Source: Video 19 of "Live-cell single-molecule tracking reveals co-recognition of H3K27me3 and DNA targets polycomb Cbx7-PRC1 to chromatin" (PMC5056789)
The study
The authors track single molecules of Polycomb Cbx proteins in living mouse embryonic stem cells, and combine this with knockouts and mutants, to study how these proteins interact with chromatin. Eed is a core component of PRC2, the complex that places the H3K27me3 mark on histone H3.

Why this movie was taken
It belongs to the set used to sort molecules by how fast they move. The cells are Eed knockout mouse embryonic stem cells into which YFP-Eed has been put back, together with HaloTag-Cbx7. HaloTag-Cbx7 is sparsely labelled with the dye JF549, so small bright spots are meant to be individual Cbx7 molecules; the green is a display colour, and the paper describes excitation at 552 nm for JF549. Single panel, inclined (HILO) illumination, one 2D plane. Frames are 30 ms apart without dark time; the printed clock runs from 0 to 14970 ms (500 frames). Scale bar 2 µm. No structure is labelled in the frames.

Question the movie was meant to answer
How do single Cbx7 molecules move, and what share stay in place, when Eed is supplied again to cells lacking it?

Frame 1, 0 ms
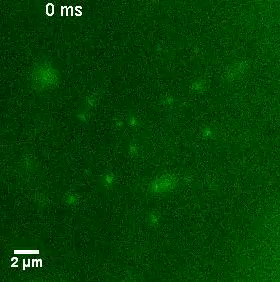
Cbx7 is a Polycomb reader protein searching the nucleus of a mouse embryonic stem cell for places to bind. It belongs to PRC1, the complex that helps keep developmental genes silent. From other work, its chromodomain recognises H3K27me3, while other parts of the protein contact DNA and join it to PRC1. PRC2 writes that mark and needs Eed to do so. Losing Eed should therefore remove a docking site, and returning YFP-Eed should restore it if the mark is rebuilt; neither Eed nor the mark is visible here. The experiment asks how many Cbx7 molecules then stay put on chromatin and how many keep diffusing.

At the start, about a dozen compact spots, well under 1 µm across, are scattered through a region probably occupied by a nucleus, whose edge is unlabelled. A freely diffusing protein covering several µm²/s would smear over more than half a micrometre in 30 ms, so the sharper spots are probably slow or bound Cbx7, and the fainter, blurred ones may be moving or out of focus. Two patches 1–2 µm wide are too broad for single in-focus molecules; they could be Cbx7 clusters, out-of-focus signal or autofluorescence. One frame cannot establish binding; persistence in place will test it.

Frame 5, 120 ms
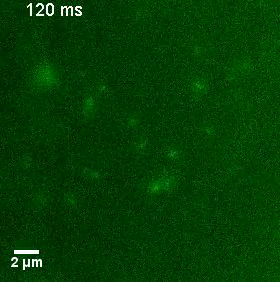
Cbx7 now separates into molecules that stay put and molecules that keep searching. Several spots, including the central one, one at the lower left of the group and one well to the right of centre, hold within about 0.2 µm for all 120 ms, though their brightness fluctuates. Such confinement fits Cbx7 carried by slowly moving chromatin. It cannot distinguish H3K27me3 docking from DNA or PRC1 contacts, and is too short to measure residence time.

Other molecules probably explore the nucleoplasm. One compact spot blurs within 30 ms and is gone by 60 ms. Another, left of the elongated patch, shifts about 0.9 µm in one frame and stays in view; a third, just below the central one, shifts about 0.8 µm; and a new one appears near the elongated patch by 90–120 ms. Steps this size imply several µm²/s if the same molecule is being linked. Losses probably reflect exit from the focal plane, but bleaching or blinking would look alike.

The broad upper-left patch barely changes. The elongated patch keeps two steady positions about 0.9 µm apart, so it is probably two slow Cbx7 molecules with mobile ones passing over them.

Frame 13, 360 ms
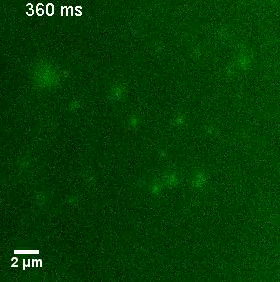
The bound and searching pools of Cbx7 now separate more clearly. The central molecule, the lower-left one, the bright end of the elongated patch and the one well to the right of centre all hold within roughly 0.1–0.2 µm, so they have stayed put for about 360 ms. Dimmer spots near the upper right also recur in place from the start and may be Cbx7 bound slightly out of focus. These molecules are probably riding on chromatin; 360 ms is only a lower limit on how long they stay, and what holds them remains unknown.

Around them, other molecules keep exploring. The signal just below the central molecule is broad until 210 ms, jumps about 0.6 µm by 240 ms, then becomes compact and creeps about 0.6 µm over 120 ms. That could be one Cbx7 slowing through brief chromatin contacts, or a second molecule replacing the first.

The second steady position in the elongated patch lasts until about 330 ms. By 360 ms the patch has resolved into its fixed end and a separate signal about 1.5 µm away, with another molecule beside them, as if the second one has been released or replaced.

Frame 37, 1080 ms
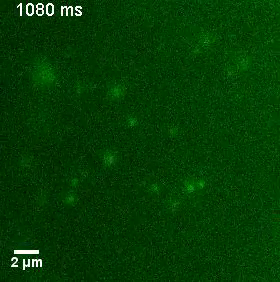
Chromatin keeps hold of some Cbx7 molecules while others join or leave the immobile pool. The central molecule, the lower-left one and the bright end of the former elongated patch remain within about 0.2 µm, raising their minimum stay to roughly 1.1 s; brief dimming in place does not mean release.

Several captures seem to occur. Right of that end, the broad newcomer of 360 ms is compact by 390 ms and then stays within about 0.3 µm, apart from dim views, to 1080 ms. One molecule settles above centre from about 330 ms, another beside the broad patch from 570 ms, and a third to the lower left of centre at about 780 ms; each then holds within about 0.3 µm. Between them, other Cbx7 wander and change brightness, probably still searching.

A molecule nearer centre, held since about 300 ms, blurs, shifts roughly 0.9 µm by 720 ms and then creeps, suggesting release and rebinding or replacement. Farther right, the one held from the start is last in place at 750 ms; signals then lie about 0.7, 1.5 and 2 µm away in successive frames, as if it were released, although a mobile molecule had been passing beside it.

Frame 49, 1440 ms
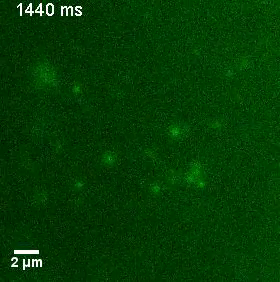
Chromatin keeps several Cbx7 molecules while others leave view. The central molecule stays within about 0.2 µm until 1170 ms and is absent from the next frame on, ending a stay of at least 1.2 s; release and bleaching would both look this abrupt. The captured molecule dims and is missing at 1170–1200 ms but shines again in the same place by 1230 ms, so it was probably held while its dye blinked or left focus.

The fixed end of the former elongated patch is missing for one frame, at 1260 ms, when a compact spot lies about 1.2 µm away. A mobile Cbx7 is wandering within 2 µm in the frames before and after, so a passer-by during a blink explains this better than an excursion and exact return.

The molecule right of centre brightens and holds within 0.2 µm for about 330 ms, which suggests rebinding or a replacement that bound. Those above centre, beside the broad patch and to the lower left of centre also stay put. The lower of the lower-left pair creeps about 0.4 µm and is missing at 1440 ms; release, bleaching and blinking all fit.

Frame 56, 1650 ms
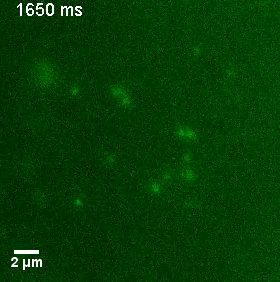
Cbx7 keeps exchanging between bound and searching pools. The fixed end of the former elongated patch stays within about 0.1 µm, so Cbx7 has probably occupied that site for about 1.65 s. Two others have now held for over a second: one above centre since about 330 ms and one beside the broad patch since 570 ms, both within about 0.3 µm. The one to the lower left of centre also stays. The captured molecule beside the former patch is last clear at 1560 ms, after about 1.2 s near one place; unbinding, bleaching or a blink could end it.

At lower left, the upper molecule of the pair is gone after 1500 ms, while the lower one returns by 1500 ms and then holds. Its earlier loss was therefore probably a blink or brief defocus, unless another Cbx7 took its place.

A newcomer appears near the molecule above centre at 1590 ms, shifts about 1.8 µm in 30 ms if it is one molecule, then slows beside it. Right of centre, a compact signal is repeatedly two-lobed from 1530 ms, probably because a mobile neighbour lies beside a held molecule.

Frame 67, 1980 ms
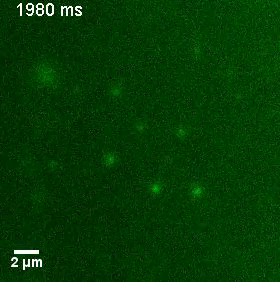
Chromatin keeps its hold on a core of Cbx7 while the searching pool turns over around it. The fixed end of the former elongated patch remains within about 0.1 µm despite dimming at 1710 and 1800 ms, extending probable occupancy to nearly 2 s. The molecules above centre (since about 330 ms), beside the broad patch (since 570 ms) and to the lower left of centre (within 0.2 µm since about 900 ms) also stay, and dim spots near the upper right persist, so the bound core is several molecules rather than one.

The two-lobed signal resolves: the right lobe drifts off by 1710 ms and is gone by 1770 ms, while the left stays within about 0.2–0.3 µm. This supports a mobile molecule having lain beside a slower one. The newcomer near the molecule above centre also leaves.

To the right of the fixed end, a broad signal shifts about 1 µm between 1650 and 1800 ms, then sharpens and moves about 0.4 µm by 1980 ms. If it is one Cbx7, chromatin probably captured it; replacement is possible.

The lower-left molecule is gone from 1710 ms onward, through release, bleaching or a long blink. Another, farther right, stays within about 0.5 µm from 1800 to 1890 ms, too briefly to call bound.

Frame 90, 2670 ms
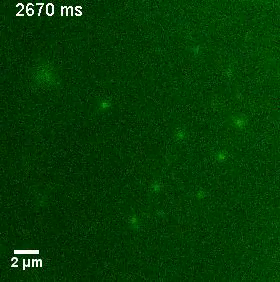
Chromatin still holds a stable set of Cbx7, but several long-held molecules now drop out. The one at lower centre, the fixed end of the former elongated patch, stays within about 0.1 µm despite dimming, so occupancy there probably reaches 2.7 s. Another, right of centre, holds within about 0.2 µm throughout. The molecule to the lower left of centre is last seen at 2070 ms, the one above centre at about 2130 ms and the one beside the broad patch at about 2280 ms, after stays of roughly 1.2–1.8 s; release and bleaching both fit.

The fixed molecule's right-hand neighbour is missing at 2100 ms, reappears within 0.3 µm, shifts about 0.5 µm by 2190 ms and then holds within 0.1 µm for about 450 ms. That fits capture after a short move, although replacement remains possible.

Two Cbx7 bind more briefly. Below the fixed end, one stays within about 0.3 µm of its place from 2130 to 2520 ms while another moves past. Above centre, one settles from about 2300 to 2430 ms after apparent jumps of over 1 µm. Elsewhere at right, signals shift 1–2 µm within about 100 ms or are replaced, probably searching molecules.

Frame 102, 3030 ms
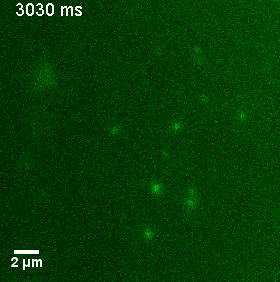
Chromatin keeps holding a few Cbx7 molecules while others slip or creep. The fixed molecule at lower centre dims at 2730 and 2850 ms but stays within about 0.1 µm, extending probable occupancy to 3.0 s. The dim spots near the upper right have recurred in place since the start and remain, so they are probably bound Cbx7 too.

Just right of centre, the molecule that had held for over a second shifts about 0.6 µm in a single frame at 2730 ms, then stays within about 0.3 µm for 300 ms. Chromatin probably released it and caught it again nearby, unless a second molecule took its place.

The fixed molecule's right-hand neighbour holds until 2880 ms, then creeps 0.5–0.7 µm by 3000–3030 ms, as if its attachment has loosened. A separate molecule about 2 µm below it moves slowly toward it over the same time.

Searching continues below the fixed molecule: a compact signal is displaced about 0.7 µm and then 1.1 µm in successive 60 ms intervals, too far for slowly moving chromatin if it is one Cbx7.

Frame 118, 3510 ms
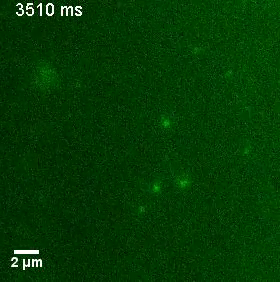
Some Cbx7 now moves in a way that fits neither firm binding nor free search. The molecule just right of centre, which had seemed caught again, creeps about 0.5 µm by 3270 ms and shifts another 0.4 µm by 3300 ms, then holds within about 0.1 µm until 3510 ms. The fixed molecule below barely moves, now probably 3.5 s in place, so whole-nucleus drift is unlikely. Repeated brief chromatin contacts, or an unusually mobile chromatin segment, would fit the creeping better than one firm site.

The fixed molecule's right-hand neighbour also wanders in steps of 0.2–0.5 µm between 3120 and 3420 ms, then broadens.

Another Cbx7 appears just below the fixed one at 3180 ms. It shifts 0.4–0.8 µm between some views yet pauses within about 0.1 µm from 3300 to 3360 ms, perhaps alternating search with short contacts.

Near the upper right, two dim molecules hold throughout, as they have since the start, so both are probably bound. Two others, left of centre and far right, are lost by 3120 ms through release, defocus or bleaching.

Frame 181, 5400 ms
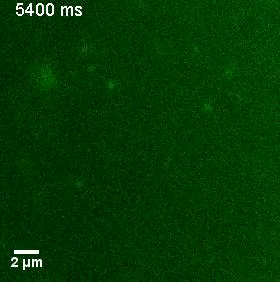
The long-standing Cbx7 molecules disappear one by one, and the field empties as fewer labelled ones remain. The fixed molecule at lower centre is last seen at 3540 ms and vanishes within one frame, ending a probable stay of at least 3.5 s. Its right-hand neighbour shifts about 0.6 µm, is faint by 4140 ms and then lost. In a related study of PRC1 in the same cell type, single dyes imaged quickly bleached within a few seconds [PMC7873255], so bleaching is at least as likely as release here and these stays are only minimum binding times.

The creeping molecule just right of centre holds within about 0.1 µm until 4920 ms and is then gone, after about 1.6 s in place. Its wandering therefore probably ended in stable binding. A molecule at lower centre moves about within roughly 1 µm until 4.2 s, then stays within about 0.3 µm until about 4.5 s.

The two dim upper-right molecules remain in place to 5400 ms, probably bound throughout. By then newcomers lie right of the broad patch and at lower left, their binding still untested.

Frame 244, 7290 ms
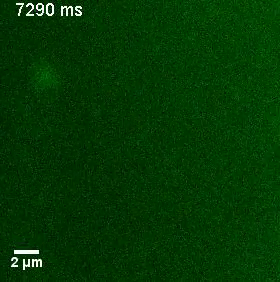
The visible Cbx7 population is running down, with the few remaining molecules still divided between held and wandering. Near the upper right, the two dim molecules present since the start vanish abruptly, one after 5610 ms and the other after 6120 ms, so chromatin probably held them for at least 5.6 and 6.1 s. About 3 µm to the left of the latter, a dimmer one remains in place to the end of the interval. Right of centre, one Cbx7 holds within 0.1 µm from 5760 to 6060 ms.

At lower left, a molecule stays near one place from about 5.5 s, moves nearly 1 µm between 5760 and 5820 ms, and is about 1.6 µm from its start by 5910 ms. It then stays within roughly 0.5 µm until about 7.0 s, as if released and recaptured; a replacement is possible because the signal fades during the move. Right of the broad patch, the brightest newcomer holds within about 0.1 µm from 5580 to 5910 ms, then wanders 0.6–0.8 µm and is lost by about 6.3 s.

By 7290 ms only dim spots remain. Bleaching probably drives this depletion rather than wholesale release, since unbound Cbx7 should still give blurred signals. The broad patch outlasts them, arguing against a single molecule.

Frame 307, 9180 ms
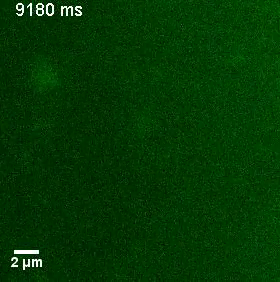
Chromatin still holds a few dim Cbx7, while only a few brighter labelled molecules pass through view. Near the top of the group, the dim molecule present since the start stays within about 0.3 µm until about 8.9 s and then stops abruptly. Fainter signals at centre and just right of centre also recur in place throughout; their steadiness fits bound Cbx7 out of focus, but their dimness leaves stationary background possible.

Near the upper right, a faint molecule holds within about 0.2 µm from about 8.25 to 8.8 s, probably bound. Signal there then wanders about 1 µm by 9180 ms, through release or replacement. A second signal about 1.2 µm to its left is a separate, more mobile visitor.

Near centre, a signal sharp at 8880 ms lies 0.5–1.6 µm away in views up to 120 ms later and is broad by 9180 ms, so a mobile Cbx7 caught briefly in focus explains it better than binding.

These arrivals show that the labelled pool was not exhausted at 7290 ms: unbleached Cbx7 probably diffuses in from outside the focal plane, or dyes recover from dark states.

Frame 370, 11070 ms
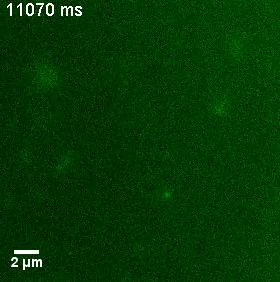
Chromatin again holds several Cbx7 as labelled molecules come back into view, though too few to estimate a bound share. At far lower left, a dim molecule appears abruptly at about 10.2 s and stays within about 0.2–0.3 µm thereafter, as expected for binding or for a bound dye leaving a dark state.

Above centre, a faint Cbx7 stays within about 0.3 µm from about 9.8 to 10.5 s. A signal then lies about 0.5 µm away and holds there to 11070 ms, which suggests a short move between contacts, or replacement.

At lower left, a molecule visible almost continuously from about 9.75 s creeps rather than staying firmly: it holds within about 0.3 µm until 10.2 s, moves roughly 1 µm by 10.8 s, and appears drawn out at 11070 ms. If it is one Cbx7, it probably alternated between chromatin contacts and short moves.

Broad signal near the upper right recurs within about 1 µm, fitting defocused or mobile molecules better than firm binding. At lower centre, a compact molecule present since about 10.4 s drifts about 0.8 µm by 11070 ms, and a more diffuse one lies to the right. Entry into focus or dye recovery could supply them.

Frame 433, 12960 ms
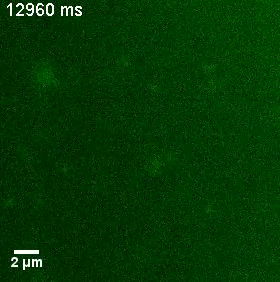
Chromatin holds several dim Cbx7 molecules in place, while the most conspicuous one moves in an intermediate way. The compact molecule at lower centre shifts only about 0.3 µm by 11340 ms, then mostly 0.3–0.9 µm in successive 90 ms steps. It is about 1.6 µm away by 12330 ms and has faded by about 12.7 s. If it is one Cbx7, that is slow for free diffusion but far for a fixed locus. It probably alternated between brief contacts and short searches, although an unusually mobile chromatin segment would also fit.

Other Cbx7 signals argue against drift of the whole field. The dim molecules above centre and at far lower left stay within about 0.2–0.3 µm through the interval, and a signal just right of centre does the same. A new dim one settles at lower right from about 11.9 s and holds. The faint central position, in contrast, ends at about 12.1 s. A lower-left molecule stays in view but wanders about 0.4 µm. The diffuse molecule at right shifts about 1.5 µm by 11400 ms and is lost by about 11.7 s, consistent with searching.

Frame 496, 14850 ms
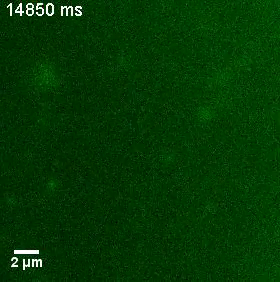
Chromatin probably holds four dim Cbx7 molecules through this interval, while brighter ones come and go. Right of centre, at far lower left, above centre and at lower right, dim spots stay within about 0.2–0.3 µm from 12960 to 14850 ms, with single-frame dropouts. Three of them appeared during the movie, at roughly 10.2, 10.5 and 11.9 s, so they are better explained by bound molecules than by constant stationary background.

Another lower-left molecule creeps about 1.5 µm over the interval, mostly between 12960 and 13590 ms and after 14490 ms, staying within about 0.4 µm in between. If it is one Cbx7, it probably alternates contacts with short moves, since its neighbours stay put.

A compact molecule at lower centre is seen from 13230 ms, shifts 0.5–1.6 µm within 300 ms and is gone by 13590 ms, as expected for searching. At right, a newcomer moves into place between about 14.2 and 14.5 s and then holds within about 0.2 µm to 14850 ms, suggesting capture.

This movie shows both held and searching Cbx7, but the share rescued by Eed needs many tracks and the knockout comparison.

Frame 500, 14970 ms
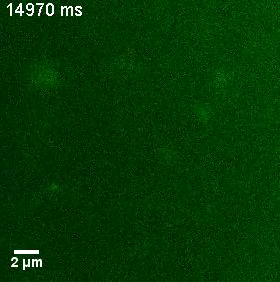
Chromatin probably holds the newcomer at right through the last 120 ms of the movie. This Cbx7 stays within about 0.2 µm in five consecutive 30 ms views, bringing its hold to nearly 0.5 s, so binding explains it better than a passing visit. The lower-left molecule shifts only about 0.3–0.4 µm in total, dims at 14910–14940 ms and brightens again nearby. That fits a blinking Cbx7 on loosely held chromatin and shows none of the large jumps of free search.

Elsewhere, the dim far lower-left Cbx7 is absent from 14910 ms, after more than 4.5 s near one place; release, bleaching or blinking could account for this. The lower-right molecule, held since about 11.9 s, is clear at 14880 ms and then dims without moving, so it has probably not been released. The one above centre flickers in place, and broad signal near the upper right brightens and fades without sharpening, probably defocused or mobile Cbx7.

The broad patch persists to the end, again unlike a single molecule, and the movie alone cannot credit any binding to Eed.

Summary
Cbx7, a chromatin reader within PRC1, divides its time between chromatin and the nucleoplasm. From other work, its chromodomain recognises H3K27me3, which PRC2 writes with Eed's help, and other contacts also hold it. At 0 ms about a dozen compact signals were visible. Within the first 360 ms they separated into molecules held within about 0.2 µm and others that blurred, jumped 0.6 µm or more between frames, or left focus. Chromatin probably held one bright Cbx7 at lower centre from 0 to 3.5 s, several others for 1.2–1.8 s in the first 2.3 s, and two dimmer ones near the upper right for 5.6 and 6.1 s. Many of these appeared or vanished within a few frames, as expected for single dyes. Others seemed to be captured, at about 330–390, 570 and 780 ms, and one wandered before staying put from 3.3 to 4.9 s. By 7.3 s only dim spots remained, probably because the dye bleached rather than because Cbx7 left chromatin. More molecules came into view after about 8.2 s, through diffusion into focus or dye recovery; dim ones then held for 3–4.7 s, and one at right from about 14.5 s to the end.

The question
The movie answers partly. With Eed supplied, some Cbx7 molecules stay in place for hundreds of milliseconds to seconds while others search, and a few move at intermediate rates. As a rough comparison of one cell per condition, over the first 5 s a distinct spot still has signal at its position 300 ms later in about 55% of cases here, 21% for Cbx7 in Eed-knockout cells, 69% for Cbx7 in wild-type cells and 90% for histone H2A. Leaving out sites occupied most of the time, the figures are about 46, 22, 48 and 73%. That direction fits Eed restoring binding, but it is not a bound share: fast molecules blur and are undercounted, bleaching shortens stays, signal levels differ between movies, and the unbound NLS control also contains a few stationary spots. In another study, about 18% of CBX7 was chromatin-bound in mouse embryonic stem cells [PMC7873255]. Nothing here shows that H3K27me3 itself causes the holding. That needs many tracks from many cells sorted by diffusion rate.

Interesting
1. Some Cbx7 creeps or pauses repeatedly (2.7–3.3 s, 11.1–12.6 s, 13–14.8 s) while neighbours stay still, and one at lower left holds, moves about 1.6 µm within 150 ms at 5.8 s, then stays near a new place. This could mean brief repeated chromatin contacts, or binding to mobile chromatin for the slower creep. Confidence is moderate for the early cases, low for the later ones. Faster imaging beside a labelled locus or histone, with chromodomain and DNA-binding mutants, would separate these.

2. The broad upper-left patch persists in place for 15 s, only dimming somewhat. It could be a Cbx7-rich Polycomb cluster, but a broad patch also lasts in the Eed-knockout movie viewed, so autofluorescence or out-of-focus dye is at least as plausible; its persistence is certain, its identity is not. Undyed cells, z-stacks and co-imaging with another PRC1 subunit would test this.

3. The dimmest held spots outlast the bright ones, up to 8.9 s against 3.5 s. They may be bound Cbx7 at the edge of the light sheet, where excitation and bleaching are weaker, or partly stationary background. Confidence is low; undyed cells and imaging at several depths or laser powers would test it.

